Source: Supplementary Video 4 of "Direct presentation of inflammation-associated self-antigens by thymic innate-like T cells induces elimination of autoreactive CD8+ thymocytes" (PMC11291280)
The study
The authors ask how developing mouse CD8 T cells become tolerant to self-antigens normally made during inflammation, and which thymic cells can present them. GFP serves as a model self-antigen. Jedi thymocytes carry a T cell receptor that recognises a GFP peptide on the MHC class I molecule H2-Kd; iNKT cells are innate-like T cells, here from IL-4-GFP reporter mice and sorted as GFP+.

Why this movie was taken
It is one of several live recordings of contacts between the two cell types in reaggregate thymus organ cultures, built with digested fetal thymus and left to assemble for 16-20 h before imaging. Jedi CD4+CD8+ double-positive (DP) cells carry CellTrace Violet and the calcium dye Cal-520 AM (brighter when calcium rises); iNKT cells carry CellTrace Yellow. The caption gives Jedi cells as green, iNKT cells as purple and calcium signal as yellow; in the supplied frames the colours look more like cyan, magenta and orange to white, so the exact mapping is unsure. Arrows in the first frame label one Jedi DP cell and one IL4-GFP-iNKT cell. Single-panel confocal view, 1 frame per min; printed clock (hh:mm:ss) 00:01:00 to 05:00:00. No scale given.

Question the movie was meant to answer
How does the Jedi thymocyte behave over time around iNKT cells, and does its calcium signal change?

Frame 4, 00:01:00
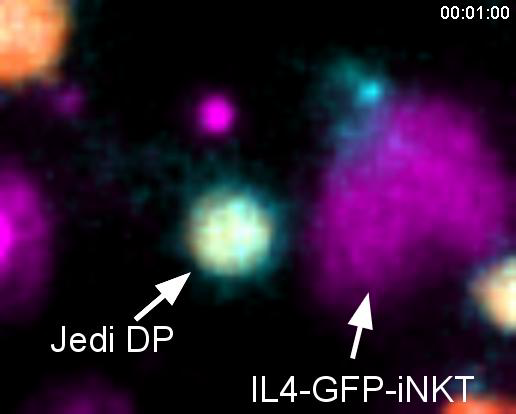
A Jedi double-positive thymocyte is at the stage when its T cell receptor is tested against self-peptides, and the test here is whether an iNKT cell can supply one. The iNKT cell makes GFP as a report of IL-4 expression, so it could display GFP peptide on H2-Kd, provided it carries that MHC molecule. From other work, receptor engagement releases calcium from the ER and opens Orai channels in the plasma membrane. Sustained calcium tends to halt a migrating thymocyte, and strong signalling can lead to deletion or diversion into another lineage.

At the start, the labelled Jedi cell is compact and rounded, and a narrow gap separates it from the much larger iNKT profile, so no contact is evident in this plane. Cal-520 signal already overlaps its CellTrace Violet, but one frame cannot separate resting calcium from an earlier response, and dye loading varies between cells. Strong calcium-channel signal in cells at the field edges shows this brightness is not unique to it; GFP could also bleed into that channel. Faint Violet-labelled material overlaps the iNKT cell's upper edge, possibly another thymocyte partly out of plane or a fragment. The test is whether the Jedi cell makes lasting contact and its calcium rises above this starting level.

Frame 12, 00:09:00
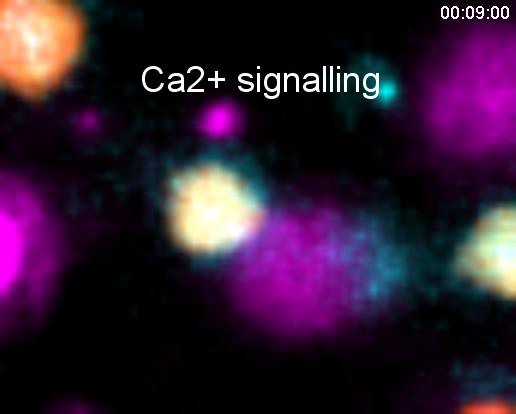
The Jedi thymocyte now touches an iNKT cell, and its calcium appears to rise about two minutes later, as expected if its receptor has found GFP peptide on H2-Kd. The gap narrows from about 4 min and the cells abut by 7 min. Between 8 and 9 min the Jedi cell's Cal-520-to-Violet balance, flat until then, rises about 1.4-fold, matching the authors' calcium label. The cell at the edge beyond the iNKT cell shifts the opposite way, arguing against a field-wide brightness change. Probably Lck and ZAP-70 have activated PLCγ1, whose IP3 empties ER calcium. The bright rim at the contact could be overlapping dyes rather than a local calcium hotspot.

The earlier single large iNKT profile was probably two overlapping cells: it narrows at the middle, then one body leaves while the other stays with the thymocyte. Late cytokinesis is less likely but not excluded. Hazy Violet material travels with the remaining iNKT cell, perhaps a second attached thymocyte. Whether the calcium rise lasts is still open.

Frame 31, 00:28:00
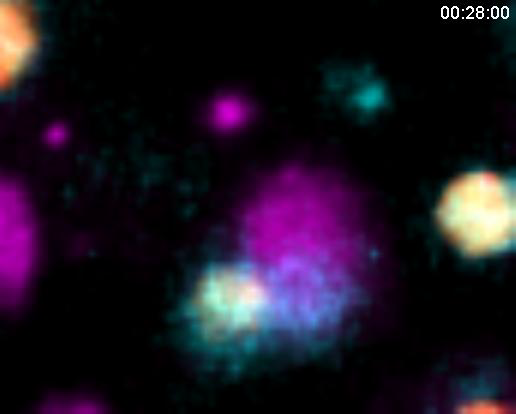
The Jedi thymocyte holds its iNKT contact throughout, consistent with a receptor-driven stop and integrin adhesion, although neither is imaged, but its calcium comes in short bursts rather than a plateau. The first rise lasts from 9 to 11 min, and by 13 min the Cal-520-to-Violet balance is back near its precontact level. It is no higher at 22-25 min, jumps again at 26-27 min, and is gone by 28 min, when the authors' calcium label has also ended. Brief store release cleared by pumps would fit; no sustained Orai entry is evident. The uncontacted thymocyte beyond the iNKT cell shows no matching bursts, but its balance is higher throughout, so high Cal-520 does not require visible contact.

The Jedi cell moves little through 25 min while the iNKT cell pivots from beneath it to its side. Then, within three minutes, it shifts to the iNKT cell's lower end, still touching; its smaller, dimmer look at 28 min may also reflect focus.

The Violet haze travels around the iNKT surface to join the Jedi cell. It flashes Cal-520 at 16 min, and probably again beside the Jedi cell at 20 min, so it is probably a second thymocyte with brief calcium signals of its own.

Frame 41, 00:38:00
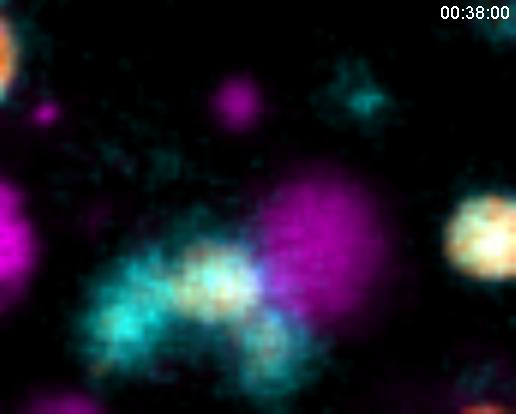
The Jedi thymocyte keeps its grip on the iNKT cell for another ten minutes without a clear calcium rise. It regains its rounded size by 30 min and barely moves along the iNKT surface, so its small size at 28 min was probably a focal shift. Its Cal-520 stays visible, but the balance with Violet remains near its precontact level throughout. Held contact therefore does not need elevated calcium at every moment; integrin adhesion, or signalling too weak for the dye to report, could keep the cells together. The uncontacted thymocyte beyond the iNKT cell keeps a higher balance, so contact-dependence remains unproven.

The Violet haze resolves into a distinct body at the iNKT cell's lower margin, supporting a second attached thymocyte. It gains clear Cal-520 between 36 and 37 min and still shows some at 38 min, probably another brief calcium pulse.

Between 36 and 38 min an elongated, Violet-rich cell arrives against the Jedi cell's far side, probably a migrating thymocyte. Its weak Cal-520 suggests low calcium or poor dye loading, and it has no visible iNKT contact.

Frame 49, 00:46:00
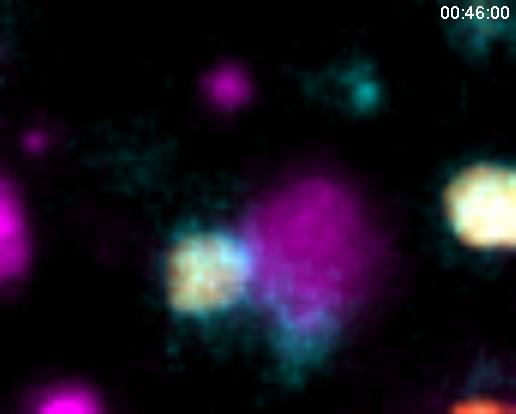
The Jedi thymocyte stays anchored to the iNKT cell, now for more than half an hour since they met, while its calcium looks close to resting. Cal-520 remains visible, but its balance with Violet wavers around the precontact level without a trend, so a long contact is again held without a clear burst. From 43 min the side facing away from the iNKT cell looks relatively richer in Cal-520, but overlapping dyes at the contact could produce this. The uncontacted thymocyte keeps the higher balance, so high calcium still cannot be assigned to contact.

The Violet-rich visitor behaves differently. It separates from the Jedi cell by 39 min, lingers nearby until 43-44 min, then overlaps a CellTrace Yellow-labelled body at 45 min, perhaps another iNKT cell, and is gone by 46 min. With little Cal-520 throughout, it looks like a scanning thymocyte receiving no strong stop signal, though poor dye loading could hide one.

The second attached thymocyte loses its Cal-520 by 39 min, so its rise lasted about two minutes. Its Violet signal spreads across the iNKT cell's lower part, then retreats to the margin, suggesting it shifts over the surface or in depth without clearly detaching.

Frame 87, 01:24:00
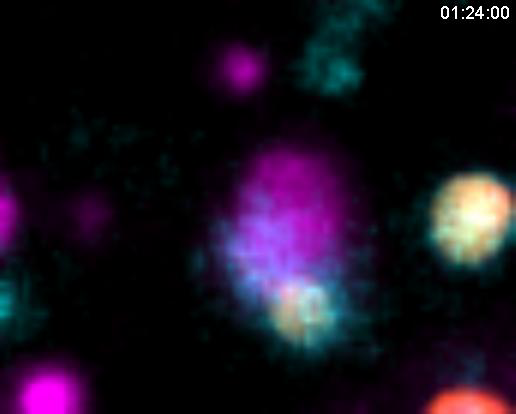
The Jedi thymocyte stays on the iNKT cell until at least 71 min, more than an hour after they met, and fires further calcium bursts rather than holding a plateau. Cal-520 surges relative to Violet at 51-54 min, near saturation at the peak, falls to a Violet-leaning balance by 59-60 min, and surges again at 67-70 min before ending by 71 min. Cycles of store release and clearance could cause this. The uncontacted thymocyte varies less and does not share the bursts, arguing against a field-wide change without tying calcium to contact. At 66-67 min a Violet-labelled strand passes the Jedi cell's outer side, perhaps another thymocyte, and may add to the start of the second burst.

Between 71 and 72 min the cluster rearranges abruptly. The bright thymocyte is no longer at the iNKT cell's side; a smaller, dimmer, Violet-leaning thymocyte sits at its lower end, and from 73 min Violet haze overlaps its body. Both thymocytes may have swung round together, or one may have left focus as the other came into view, so which body is the Jedi cell is uncertain and the weaker Cal-520 cannot be read as its calcium falling. By 84 min the lower cell is rounder and still attached.

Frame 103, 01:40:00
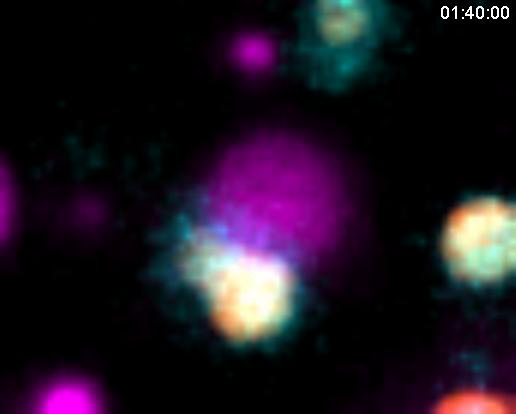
The iNKT cell now clearly holds two thymocytes on one side. The Violet haze along its flank retracts downward after 87 min and takes shape from about 89 min, becoming a distinct second body beside the lower thymocyte by 95-97 min. Both bodies carry Cal-520, so one iNKT cell could be presenting antigen to two Jedi cells at once.

Between 99 and 100 min the lower cell fires a calcium burst: its Cal-520 jumps in a single minute while its Violet signal hardly changes, which refocusing alone would not produce. The cell brightens in place and now looks like the original Jedi thymocyte at its own peaks. That resemblance does not settle identity, because the flank cell could equally be the original if both swung round together at 72 min.

The iNKT cell rounds up from its elongated form, perhaps moving less. Meanwhile a Violet-rich, Cal-520-poor cell passes the field edge and is gone by 92 min.

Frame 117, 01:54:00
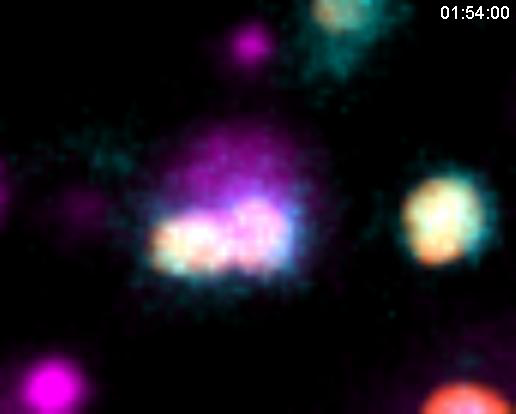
Two thymocytes stay attached to the same iNKT cell but signal differently: the lower one in short bursts, its flank neighbour with a growing, lasting rise. The lower cell's burst is over by 102 min, and it stays Violet-leaning until 109 min apart from a brief rebound near 103 min. It fires again at 110-111 min, then falls back by 112 min. The uncontacted thymocyte shows no matching swings, so field-wide flicker is a poor explanation. Clearance by SERCA and plasma-membrane pumps would fit each fall.

The neighbour starts Violet-leaning, gains Cal-520 from 105 min while its Violet changes little, and stays Cal-520-leaning to 114 min. Continued receptor engagement with Orai entry could sustain that, whereas the lower cell's bursts look like intermittent engagement.

Between 112 and 114 min the pair swings up under the iNKT cell without detaching. The neighbour becomes the outer cell, and the lower cell comes to overlap the iNKT cell, whose CellTrace Yellow tints it, so its calcium is harder to judge. A tighter contact or stacking in depth could both produce this overlap.

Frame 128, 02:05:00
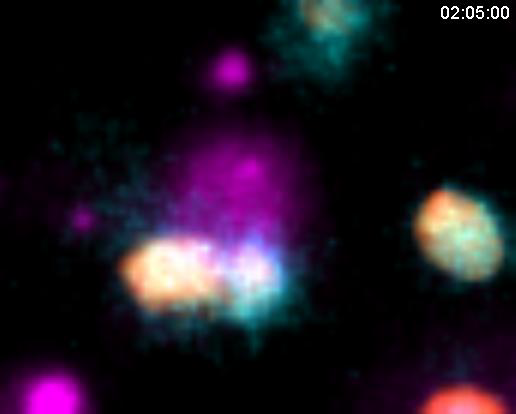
The iNKT cell still holds both thymocytes, and their calcium balances have moved further apart. The outer one, formerly the flank neighbour, continues the rise that began near 105 min: by 125 min Cal-520 is about 1.6 times its Violet signal, above the level the labelled Jedi cell showed before contact. Its enlargement suggests better focus too, but focus alone should not tilt the balance so steadily, so continued receptor signalling is likelier. Its partner, the cell that fired bursts at 100 and 110 min, emerges from overlap with the iNKT cell with Cal-520 and Violet about even, and its far side, least tinted by CellTrace Yellow, leans towards Violet by 123-125 min. Its calcium is probably lower, perhaps because pumps are outpacing Orai entry, though depth could contribute.

The pair slides downward relative to the iNKT body, loosening the overlap without visible detachment. That favours stacking in depth over tighter contact.

The uncontacted thymocyte shifts back and forth and elongates by 125 min, suggesting it is not firmly arrested, despite Cal-520 that remains substantial but more mixed with Violet.

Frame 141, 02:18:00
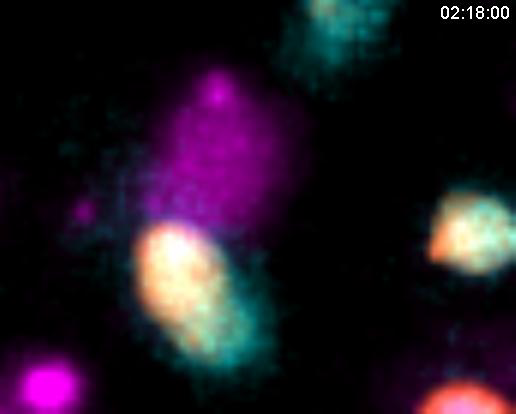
The iNKT cell now keeps only one thymocyte in evident contact. Between 125 and 127 min, the second thymocyte swings out from the iNKT cell to the far side of its partner, then stays there. Free of overlapping CellTrace Yellow, it is plainly Violet-rich and Cal-520-poor, supporting the lower calcium inferred at 125 min. That state preceded the separation, so weakening receptor signalling may have released its stop and integrin grip, though contact outside this plane remains possible.

The thymocyte still touching the iNKT cell, the former flank cell, keeps strong Cal-520 throughout, consistent with continued Orai entry. Whether it is the originally labelled Jedi cell or its Violet-labelled companion cannot be settled across the rearrangement at 72 min. The contrast fits contact-dependent signalling, but the bright uncontacted thymocyte still argues against it as the only explanation. By 138 min Cal-520 extends into the second cell's inner part, more likely overlap than a new rise.

The uncontacted thymocyte drifts outward and forms a Cal-520-rich point by 136-138 min, so high Cal-520 does not prevent its movement.

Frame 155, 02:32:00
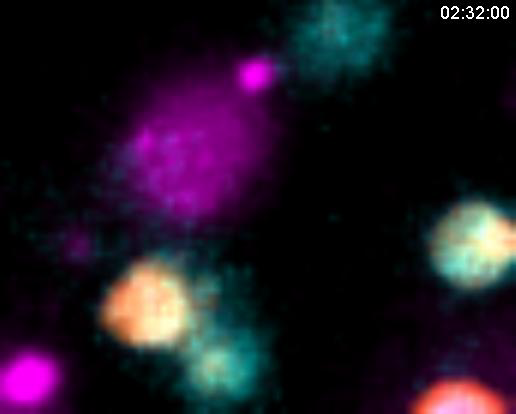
The Cal-520-rich thymocyte now lets go of the iNKT cell, ending more than two hours of association whether it is the labelled Jedi cell or its early companion. It stays pressed against the iNKT cell through 147 min, contact is thin or lost by 149-150 min, and a clear gap separates them at 152 min. The thymocyte does most of the moving and takes on a blunt point on its outer side, suggesting resumed motility and release of integrin adhesion, though a thin tether or contact out of plane could be missed.

Cal-520 stays strong relative to Violet through the release, if anything slightly higher than at 126 min, so a calcium fall did not precede it, unlike in its partner. Orai channels may still be open; the next minutes should help tell. The Violet-rich partner moves with it, still adjacent, so the two thymocytes may adhere to each other.

The uncontacted thymocyte loses its Cal-520-rich point, and its richest region later lies on the opposite side. This suggests a changing shape or dye distribution, or an overlapping neighbour.

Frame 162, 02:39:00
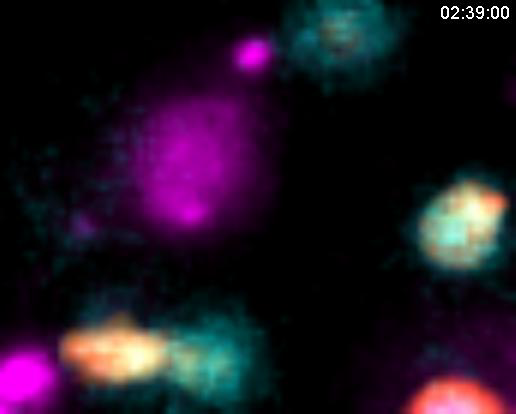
The Cal-520-rich thymocyte has resumed moving after release, though slowly: it shifts less than its own diameter in seven minutes while the gap to the iNKT cell widens. From 156 min it stretches, and by 159 min it is clearly elongated, its narrow leading end nearly touching a compact CellTrace Yellow-labelled body, possibly another iNKT cell or a fragment. This looks like actin-driven polarisation for migration, though tilting out of focus could also thin it.

Its Cal-520 does not fall without visible iNKT contact. The balance with Violet reaches about twofold by 159 min, higher than during contact, while the uncontacted thymocyte shows no such increase. Continued contact is therefore not needed to keep it high; Orai entry may outlast receptor engagement, or the cell may be losing calcium control. Less overlap with the Violet-rich partner could add to the shift, and could also explain the leading end's higher balance without a calcium gradient. That partner remains Cal-520-poor and moves along, supporting adhesion between the two thymocytes.

The uncontacted thymocyte's Cal-520-rich point shifts around its edge, suggesting a rotating protrusion or a neighbouring fragment.

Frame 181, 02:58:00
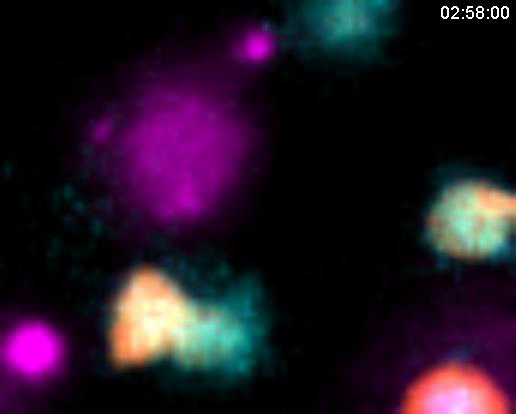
The Cal-520-rich thymocyte keeps remodelling its shape but makes little headway, so its behaviour reads better as probing from a fixed base than as resumed migration. Through 172 min it stays stretched toward the compact CellTrace Yellow body without advancing. Between 172 and 173 min that extension is withdrawn and the cell becomes a wedge, one corner pointing toward the former iNKT partner. Actin may have collapsed at one end and regrown at another, while adhesion to the Violet-rich thymocyte anchored it; a change this quick could also be rotation of a flattened cell. The gap to the iNKT cell narrows, but no renewed contact is evident by 178 min.

Cal-520 stays nearly twice as strong as Violet almost half an hour after release. Both thymocytes that could be this cell had much lower balances earlier in the movie, so fixed heavy dye loading is a poor explanation; calcium has probably stayed raised, through lingering Orai entry or failing clearance. The side facing away from the Violet-rich neighbour is Cal-520-richest in both shapes, supporting dye overlap over a calcium gradient.

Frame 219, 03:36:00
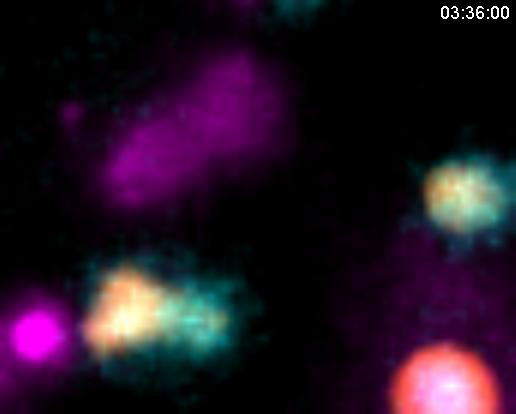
The Cal-520-rich thymocyte remains free of its former iNKT partner an hour after release, yet its Cal-520 stays high relative to Violet, close to twofold until about 200 min and only slightly lower by 213-216 min. In other T cell work, calcium usually falls within minutes once receptor engagement stops. Since the balance was near even or Violet-leaning in both candidate cells earlier, the high level looks acquired rather than a matter of dye loading: prolonged calcium entry, contact out of plane or a stressed cell losing calcium control could each explain it.

The thymocyte stays wedge-shaped and joined to its Cal-520-poor partner. From 197 min the pair edges toward the compact CellTrace Yellow body, and by 210 min one corner nearly meets it as that body also moves closer; a slight gap remains at 216 min. This suggests weak, actin-driven probing while adhesion between the thymocytes limits travel. The body's small, round, intensely labelled form could be a shrunken, dying iNKT cell.

The former iNKT partner keeps remodelling, from rounded at 203 min to elongated and waisted by 216 min, without re-engaging. The uncontacted thymocyte loses its Cal-520-rich point by 191 min but otherwise persists, favouring a neighbouring cell or fragment over a protrusion.

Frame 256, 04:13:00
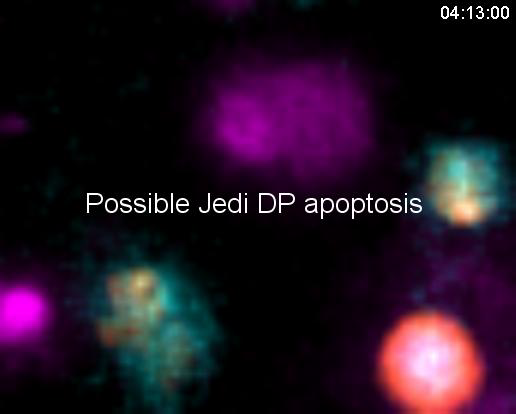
The Cal-520-rich thymocyte now appears to be breaking down, about 90 minutes after leaving the iNKT cell. A lobe pinches out toward the compact CellTrace Yellow body by 222-228 min, possibly an early bleb rather than actin probing. The abrupt step comes between 234 and 241 min: the pair's total Cal-520 drops by about 40%, Violet by less, and its outline frays. By 253 min only Cal-520-rich patches remain within Violet haze. The authors label this possible Jedi apoptosis from 244 min.

Deletion after strong receptor signalling, probably through Bim and caspases, would fit. In thymic slices active caspase 3 appears from 2 h and cell loss from 3 h after antigen (PMC3660248), and this cell had been with the iNKT cell since the first minutes, nearly 4 h earlier. Neither pathway is imaged, and damage or culture stress could also kill it. Cal-520 loss here may be dye escaping a leaky membrane, so it need not mean calcium fell. Defocus could contribute, though other cells remain well defined. The Violet-rich partner also becomes ragged, so its fate is unclear.

The former iNKT partner rounds up and moves away. The uncontacted thymocyte turns Violet-leaning yet stays compact, and its Cal-520-rich spot returns, weakening my neighbour-or-fragment reading.

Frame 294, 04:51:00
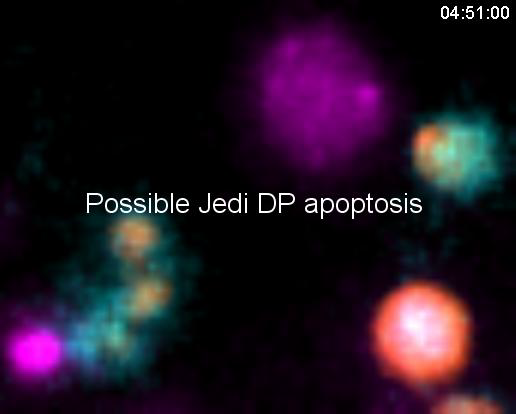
The Cal-520-rich thymocyte does not recover, and its remains slowly sort into rounded bodies, strengthening the case for apoptosis. One irregular Cal-520-rich patch compacts by 272-275 min, and a second, smaller one is distinct from 278 min, the two often joined by a narrow neck amid ragged Violet haze. From other work, caspase-cleaved ROCK1 drives the actomyosin contraction behind apoptotic blebbing (PMC8087448), and that probably acts here. Retained Cal-520 suggests some fragments are still membrane-enclosed, so the general leak I proposed at 253 min was probably too broad, although dye trapped in organelles could look similar.

The second body changes sides between 266 and 291 min, so the remains are rearranging. In thymic slices, thymocyte death and uptake by macrophages occur together (PMC3660248), so an unlabelled phagocyte may be handling them, though none is visible. The Violet-rich partner can no longer be separated from them, and its Violet signal reaches the compact CellTrace Yellow body by 291 min.

The former iNKT partner stays rounded and does not re-engage. The uncontacted thymocyte remains compact while its Cal-520-rich spot shifts around its edge, so the breakdown is not field-wide.

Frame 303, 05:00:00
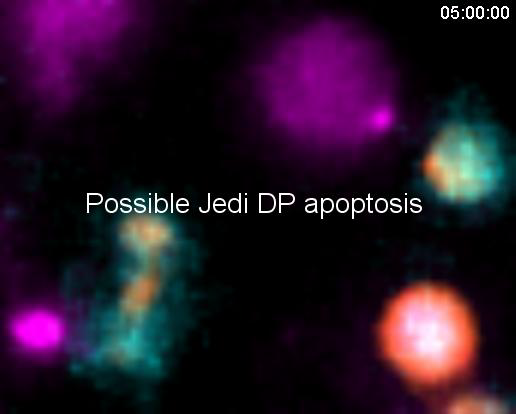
A motile iNKT cell sweeps across the dying thymocyte's remains without stopping, as expected if they no longer offer a strong adhesive or receptor-driven hold. It enters from the field edge by 293 min, overlaps the lower remains at 294-295 min, then the upper Cal-520-rich body by 296-297 min, and reaches the opposite edge by 300 min. It carries off no visible Violet, so it probably crawled over or beneath them rather than engulfing them. The brief brightening of the bodies is CellTrace Yellow overlap, not calcium.

Both Cal-520-rich bodies survive the passage, still partly membrane-enclosed and linked by a neck at 300 min. The Violet haze draws back from the compact CellTrace Yellow body, so that contact was loose or only overlap.

The former iNKT partner stays rounded while a bright spot shifts around it, perhaps a dye-rich vesicle. The recording thus ends with prolonged contact, sustained high Cal-520 before and after release, and probable death in sequence, but neither contact-dependent calcium nor contact-caused death is established.

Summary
Jedi double-positive thymocytes test their T cell receptor against self-peptide on MHC. An iNKT cell could supply GFP peptide on H2-Kd, and from other work strong engagement raises calcium, slows migration and can trigger deletion. Here the labelled Jedi thymocyte met an iNKT cell by 7 min and stayed on it until at least 71 min, firing calcium bursts of a few minutes between longer spells near its starting level. A second, Violet-labelled thymocyte rode the same iNKT cell and flashed too (16 and 37-38 min). The cluster rearranged between 71 and 72 min, so which of the two is the labelled cell is unknown afterwards. From about 97 min both can be followed: one fired bursts at 100 and 110 min, turned Violet-leaning and lost visible iNKT contact at 125-127 min; the other rose in Cal-520 from 105 min, stayed high, and let go at 149-152 min. They stayed joined and travelled little. The Cal-520-rich one dimmed and frayed at 234-241 min, and by 253-300 min only Cal-520-rich bodies in Violet haze remained, consistent with apoptosis.

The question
The movie answers this partly. Behaviour is fairly clear: gap (1 min), contact (7-71 min, for example 46 min), two thymocytes on one iNKT cell (97-125 min), release (152 min; separate at 178 min) and probable death (from 241 min; remains at 300 min). Calcium signal did change. The Cal-520-to-Violet balance was flat for the minutes before contact, rose about 1.4-fold at 9-11 min, and burst again at 26-27, 51-54 and 67-70 min, returning near its starting level in between. One thymocyte of the pair then rose steadily and held about twice the labelled cell's precontact balance from 159 min to about 200 min, well after release. Both candidates had been lower earlier and the uncontacted thymocyte showed no such rise, so fixed dye loading or field-wide fading does not explain it. In a companion recording, a contact with a GFP-negative iNKT cell gave no visible rise. Yet here a thymocyte without visible iNKT contact kept a high balance, and the sustained rise outlasted contact. Contact-dependent calcium and contact-caused death are therefore suggested but not shown; identity, focus, saturation and overlap limit the reading.

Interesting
1. Two thymocytes sharing one iNKT cell differed in Cal-520 pattern, bursts against a lasting rise (109 and 125 min), and stayed together after leaving it (178 min). The one whose balance fell left first. Signal duration may set how long each stays on the iNKT cell, and the two may adhere directly. I am sure of the association and fairly sure the balances differed. Ratiometric calcium imaging in 3D, with LFA-1 blockade, would test it.

2. The cell that broke down, about 90 minutes after release, was the one with the lasting rise. Earlier signalling could commit a cell to delayed death, as in thymic slices, where cell loss begins about 3 h after antigen (PMC3660248); alternatively, a cell already failing may lose calcium control. This is one cell and confidence is low. A live caspase-3 reporter, comparing Jedi cells with GFP-negative or H2-Kd-deficient iNKT cells and Bim-deficient Jedi cells, would test it.

3. A large round cell, well seen at 300 min, combines strong calcium-channel signal with central CellTrace Yellow and little evident Violet, whereas the partner iNKT cell shows almost no calcium-channel signal. It could be a GFP-bright iNKT cell, a dying cell or a phagocyte, and GFP display may vary between iNKT cells. The difference is clear but its identity is a guess. Imaging without Cal-520, plus macrophage and viability markers, would separate these.

